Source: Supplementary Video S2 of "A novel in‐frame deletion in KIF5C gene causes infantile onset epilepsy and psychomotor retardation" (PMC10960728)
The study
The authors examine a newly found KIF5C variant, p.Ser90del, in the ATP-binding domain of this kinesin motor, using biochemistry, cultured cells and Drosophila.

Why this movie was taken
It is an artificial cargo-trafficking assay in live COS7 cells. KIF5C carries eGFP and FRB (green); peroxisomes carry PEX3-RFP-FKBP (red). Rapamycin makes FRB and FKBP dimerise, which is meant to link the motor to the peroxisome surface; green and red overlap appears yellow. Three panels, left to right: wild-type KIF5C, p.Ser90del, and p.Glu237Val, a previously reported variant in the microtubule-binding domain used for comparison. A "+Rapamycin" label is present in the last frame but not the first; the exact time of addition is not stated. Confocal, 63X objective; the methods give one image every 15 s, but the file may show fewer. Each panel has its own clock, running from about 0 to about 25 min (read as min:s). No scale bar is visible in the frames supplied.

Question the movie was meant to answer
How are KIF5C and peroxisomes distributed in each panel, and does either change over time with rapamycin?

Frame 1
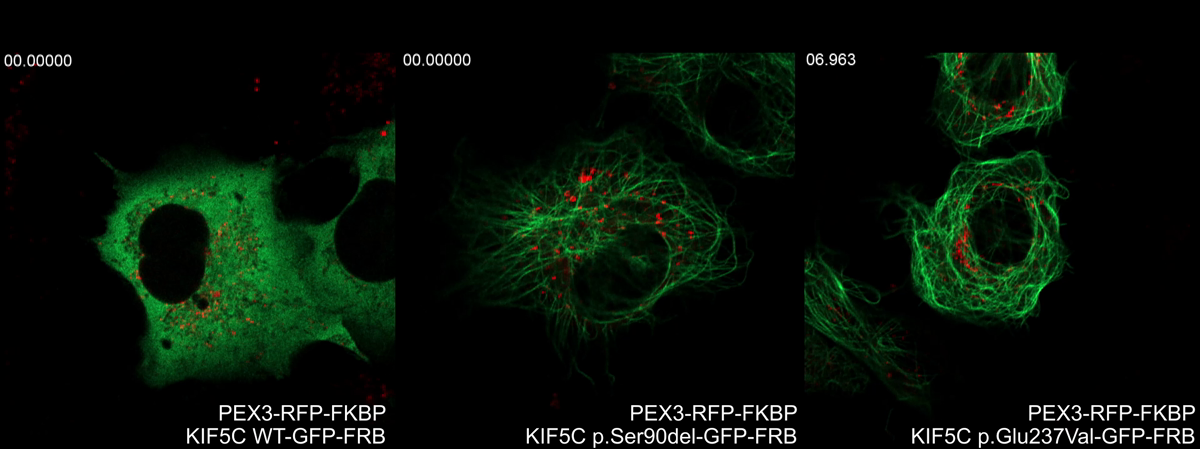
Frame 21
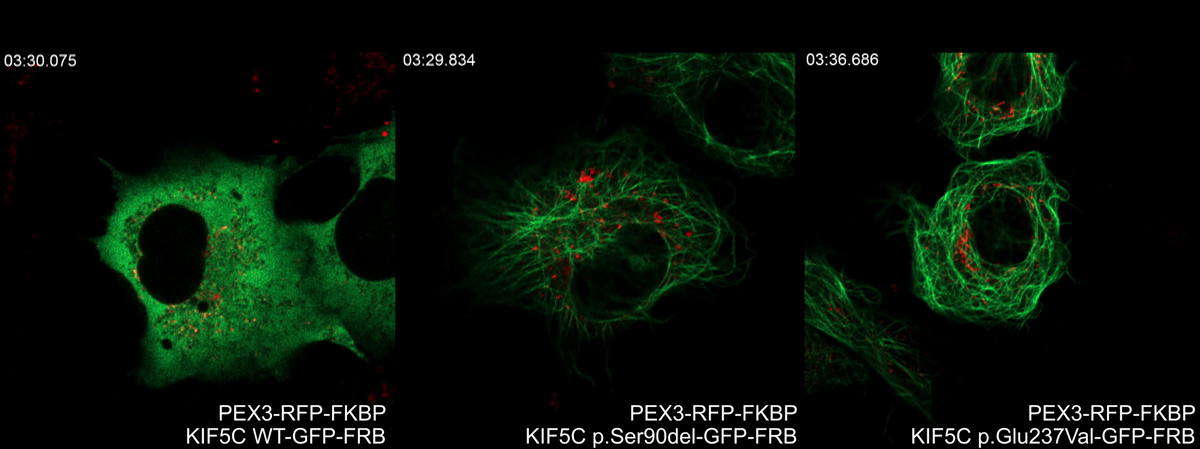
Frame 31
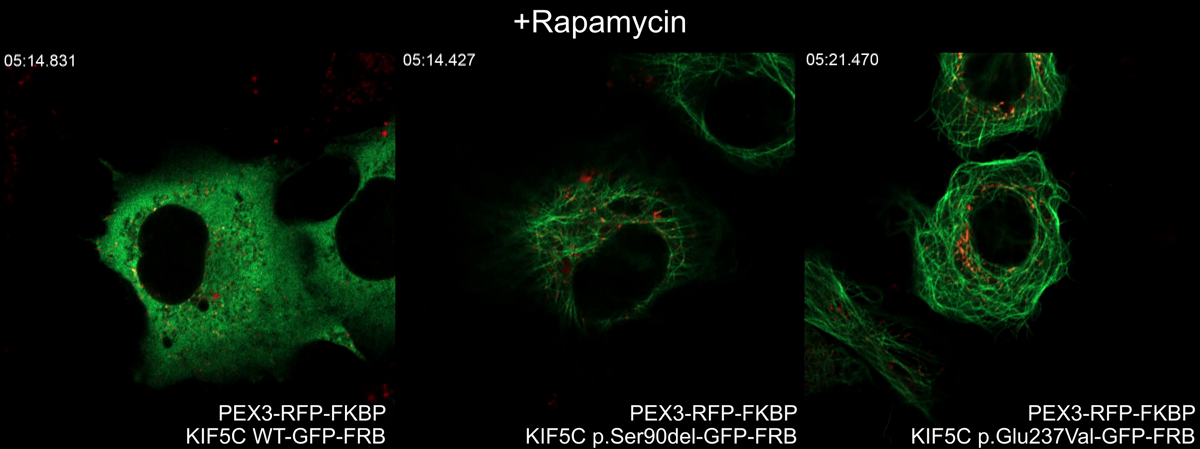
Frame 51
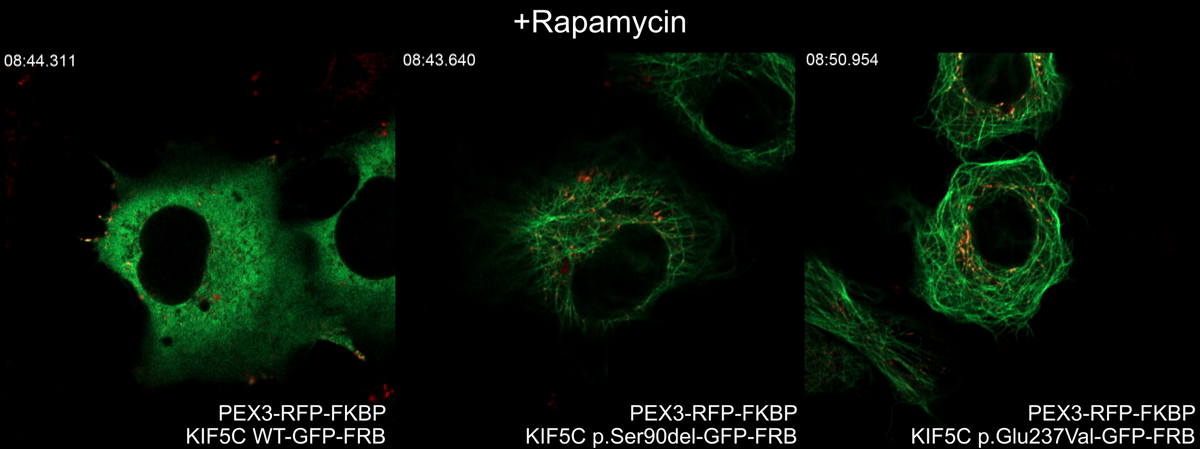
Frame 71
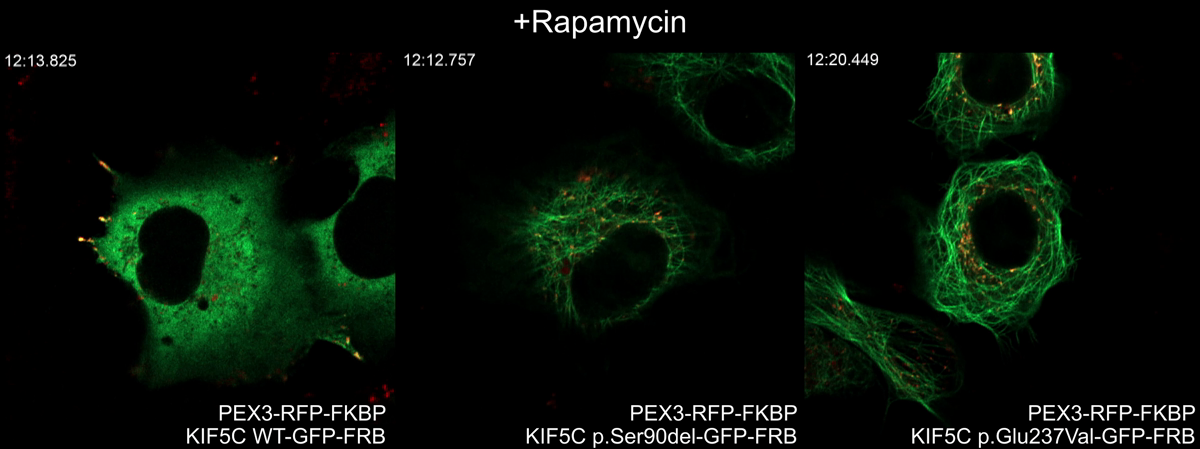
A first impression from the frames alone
Some PEX3-RFP bodies seem unable to take up motor. Most peroxisomes gain eGFP within minutes, but these bodies stay RFP-dominated to or near the end and do not move, although wild-type cytosolic motor surrounds them. Similar bodies appear in two wild-type cells and in a p.Ser90del cell. Slow drug entry is unlikely, because nearby peroxisomes load. The wild-type clump touches a round space that excludes cytosol. A guess is that these bodies are inside lysosomes or autophagosomes, where the FKBP tag is shielded or degraded while RFP, often acid-resistant, survives. That would make them a readout of pexophagy. Alternatives are tightly packed aggregates or mistargeted PEX3.

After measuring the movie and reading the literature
Few red bodies take up little motor
After rapamycin links a green motor to red-tagged peroxisomes, one red body in each of three of eight filmed cells stays darker in green than its surroundings for most of the time it can be followed, but what these bodies are is untested.

First, what could not be tested: nothing in the movie marks lysosomes, autophagosomes or a second peroxisomal protein, and there is no untransfected cell to show autofluorescence. The pexophagy reading is therefore untested.

Rapamycin joins a green motor to red peroxisomes. The first reader noticed red bodies that seem never to take up motor. On the 30 distinct images, I find a green-depleted red body in 3 of 8 motor-positive cells, one per cell.

In the wild-type cell a clump by the nucleus is a hole in the green cytosol, 0.47 of its surround at the start and mostly 0.5-0.65 later, where random cytosol falls below 0.63-0.70 only 1% of the time. The hole precedes the drug. But it does not last cleanly: the ratio is 0.73 at u21 and 0.85-0.98 in the final image, where the clump looks orange, and its green rose over time. Slow loading of a packed cluster fits this body well. It also moves about five pixels toward the vacuole.

In the p.Ser90del cell a dim, even, two-lobed body stays at 0.25-0.5 once in focus, below chance and low in 10 of 10 late images. Exclusion before the drug is not shown there. I added a similar dim body in a p.Glu237Val corner cell, 0.29-0.53 late, but it is only borderline against chance and was 0.8-0.9 earlier. The reader's neighbouring wild-type body, about 0.9, is within chance.

The measure can see loading: p.Ser90del puncta rise from 0.98 to 2.05, corner-cell puncta from 0.84 to 2.04, and two large p.Ser90del clusters became strongly green. Against this, big puncta have lower green-to-red than small ones, so packing stays a rival.

Inferred, not seen: closed lysosome-like bodies. Red tags can be released in lysosomes and PEX3 overexpression can trigger pexophagy, but the two dim bodies could equally be autofluorescent residual bodies without any PEX3. I give RFP-from-pexophagy about 25%.

The source passages, Fig. 5 and the supplement do not discuss such bodies; Fig. 5 shows a small uncommented red remnant in the last wild-type panel. The nearest opened paper, PMC9581516, uses the same assay but scores whole cells; testing tag access to find sequestered material is established. What is left as new is three unexplained bodies in one movie. Video S1 cannot test it. A lysosome stain and untransfected cells would settle most of it.

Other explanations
1) Packed peroxisome cluster or PEX3 aggregate that loads slowly, about 30%, best for the WT clump: its green rises late, and big puncta have lower G/R than small ones (Spearman -0.36 to -0.60). Against: two big Ser90del clusters ended brighter in green than their surround; motor differs between those cells. 
2) Imaging artefact (focus, colour compression, chance gaps in the microtubule mesh), about 10%: strongest against the added body, whose ratio sits at the 1st-5th percentile of chance. Weak for the Ser90del body, below 0.75 in 10 of 10 late images. 
3) Mistargeted PEX3 on another membrane, about 5%: its FKBP should still face the cytosol (inference). 
4) Red autofluorescence without PEX3: included in the 55% above, the main threat to the pexophagy idea. Red objects with no green lie outside motor-positive cells (R up to 155, G 0-3), but those may be PEX3-only cells. 
5) Slow drug entry into the cell: unlikely, nearby peroxisomes load within minutes.

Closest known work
Nearest: PMC9581516 (opened): same PEX3-mRFP-FKBP/FRB assay in COS-7, fixed at 30 min; scores whole-cell dispersion and omits cells whose motor does not reach peroxisomes; passages read do not mention single non-loading bodies. 
PMC6054611 (opened): HaloTag-LC3 with a membrane-impermeable ligand separates cytosol-accessible from sequestered tags: same logic as the proposed readout, different tag and cargo. 
PMC8147788 (review, opened): PEX3 overexpression induces pexophagy with clustered peroxisomes (citing Yamashita 2014, not opened). 
PMC9944197 (opened): Keima-SKL reports peroxisomes in lysosomes by pH. 
PMC3931630 (opened): mCherry released from fusions in lysosomes; cites Katayama 2008 (not opened). 
Left as new: only the description of three green-depleted red bodies in this assay; no mechanism.

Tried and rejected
Chance test for green holes: WT clump outside it except u21 and u29; neighbour WT body inside it; Ser90del body outside, added body borderline. Second p.Glu237Val corner spot (852,387): only late, track lost, not counted. Clump fixed in place: rejected. Size against loading keeps packing alive. Red objects outside motor-positive cells cannot separate RFP from autofluorescence. Searches for non-loading peroxisomes in this assay and for sequestration by FKBP/FRB returned no direct precedent.

